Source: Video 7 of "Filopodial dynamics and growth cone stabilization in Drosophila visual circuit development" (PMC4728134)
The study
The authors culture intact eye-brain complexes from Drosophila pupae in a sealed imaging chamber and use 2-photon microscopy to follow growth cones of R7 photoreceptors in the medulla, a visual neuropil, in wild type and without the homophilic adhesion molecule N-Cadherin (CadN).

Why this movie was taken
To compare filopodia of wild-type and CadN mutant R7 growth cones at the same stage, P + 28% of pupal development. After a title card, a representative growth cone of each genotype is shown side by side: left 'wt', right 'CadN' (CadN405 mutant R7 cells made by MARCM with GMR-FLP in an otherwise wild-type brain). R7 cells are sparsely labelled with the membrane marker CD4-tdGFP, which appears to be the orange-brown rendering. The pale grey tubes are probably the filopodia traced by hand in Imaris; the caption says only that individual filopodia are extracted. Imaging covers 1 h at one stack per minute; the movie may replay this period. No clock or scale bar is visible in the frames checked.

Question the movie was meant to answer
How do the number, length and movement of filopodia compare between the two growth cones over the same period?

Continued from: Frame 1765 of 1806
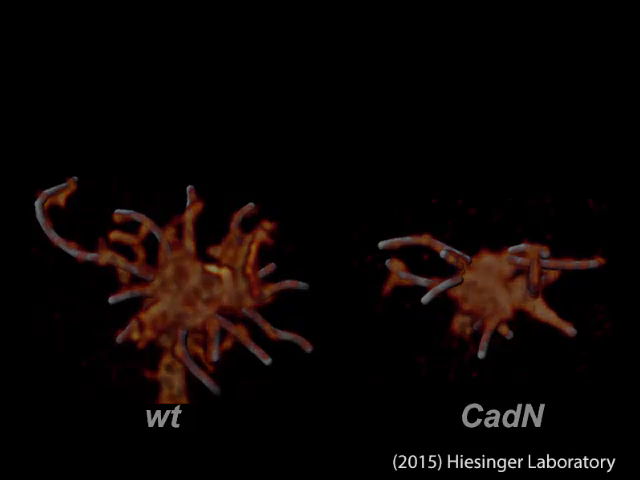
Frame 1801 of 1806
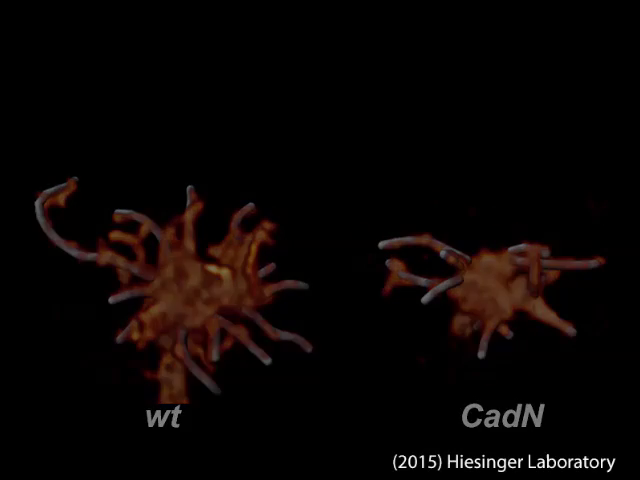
Neither R7 growth cone remodels as the movie closes: every membrane process and traced filopodium keeps its length, bend and position, so this is still one held moment and adds nothing about speed or lifetime.

The final view does show that filopodia are only part of each terminal's protrusive membrane. One CadN mutant process widens steadily toward the cone body and shows a trace only at its tip. The membrane probably hides the rest, because a trace ran along this whole process when the traces stood alone. R7 can therefore probably still spread sheet-like membrane around a filopodium's base without CadN. In growth cones generally, branched actin supports such sheets while bundled actin supports filopodia. The wild-type cone likewise has thick, branched membrane between its traced filopodia.

Filopodial tracing therefore tests how CadN affects thin, exploratory processes, not the whole terminal. The wild-type cone's wider spread of filopodia fits CadN tuning that exploration, but whether this helps R7 hold its medulla layer lies beyond this movie.

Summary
R7 growth cones explore the medulla with filopodia. In growth cones generally, actin assembly drives tips outward while retrograde flow and disassembly pull them back; CadN contacts may help couple that actin to neighbouring cells. The CadN mutant cone, followed from 0:00 to 0:58:60, remodelled throughout. By 6 minutes most projections had changed while one long extension persisted. A stub grew about 2 µm between 16 and 19 minutes. Its span fell from almost 10 to about 7 µm by 33 minutes, then recovered to 10 µm at 42. A filopodium that was a spike at 36 minutes crept outward, leapt about 1.5 µm in the minute before 42 to reach nearly 4 µm, and was still present at the end; another grew from about 1.5 to 3 µm between 55 and 57 minutes. The side-by-side traces cover only about eight minutes, roughly 12 to 20 minutes for the mutant. In another movie of this study, the same wild-type cone matches the first view at 20 minutes and the closing one at 27. The wild type kept its roughly 7 µm curved filopodium while others lengthened, shortened, came and went. Its highlighted filopodium reversed repeatedly; the matched mutant one barely moved.

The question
The movie answers this partly. Counts were similar, about a dozen traces each (frame 1281) and eleven wild-type against about fourteen mutant ones (frame 1521), with overlap and untraced branches leaving them uncertain. Wild-type filopodia were often longer, mostly 1.5–4 µm against many near 1 µm, though several mutant ones reached 3–4 µm (frames 897, 965, 1697). In the matched pair, the wild-type filopodium went from just over 2 to nearly 3, then 1.4, then 2.5 µm; the mutant one stayed at 0.7–1 µm (frames 1521–1685). One of the mutant's steps is a repeat, so its stillness is partly missing data. Yet another mutant filopodium moved faster than 1 µm per minute (frame 897). One cell per genotype, a few minutes and a chosen pair cannot establish the size or generality of the defect.

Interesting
1. The mutant filopodium that was a spike at 36 minutes kept its shaft for at least 23 minutes while its tip hooked, straightened, shortened and regrew. Another movie of this study says some wild-type filopodia at this stage last the whole hour, so such persistence is not peculiar to the mutant. Molecules other than CadN may stabilize it. The persistence is clear; the cause is a guess. Imaging actin and candidate adhesion proteins in mutant R7 cells would test it.

2. Mutant filopodia often grew while neighbours shrank (24–42 minutes). They might compete for actin or membrane, or simply be controlled independently. I am moderately sure of the pattern, but not of competition. Length changes could be correlated across many cones, then a single filopodium locally ablated to see whether its neighbours grow.

3. Wild-type filopodia surrounded most of the cone, whereas mutant ones clustered on opposite sides (frames 1125, 1697). CadN contacts might sustain exploration in all directions. Confidence is low, because cell orientation and projection could produce this. Measuring filopodial angles in 3D across many cells, relative to the axon and medulla layers, and restoring CadN in mutant R7 cells would test it.

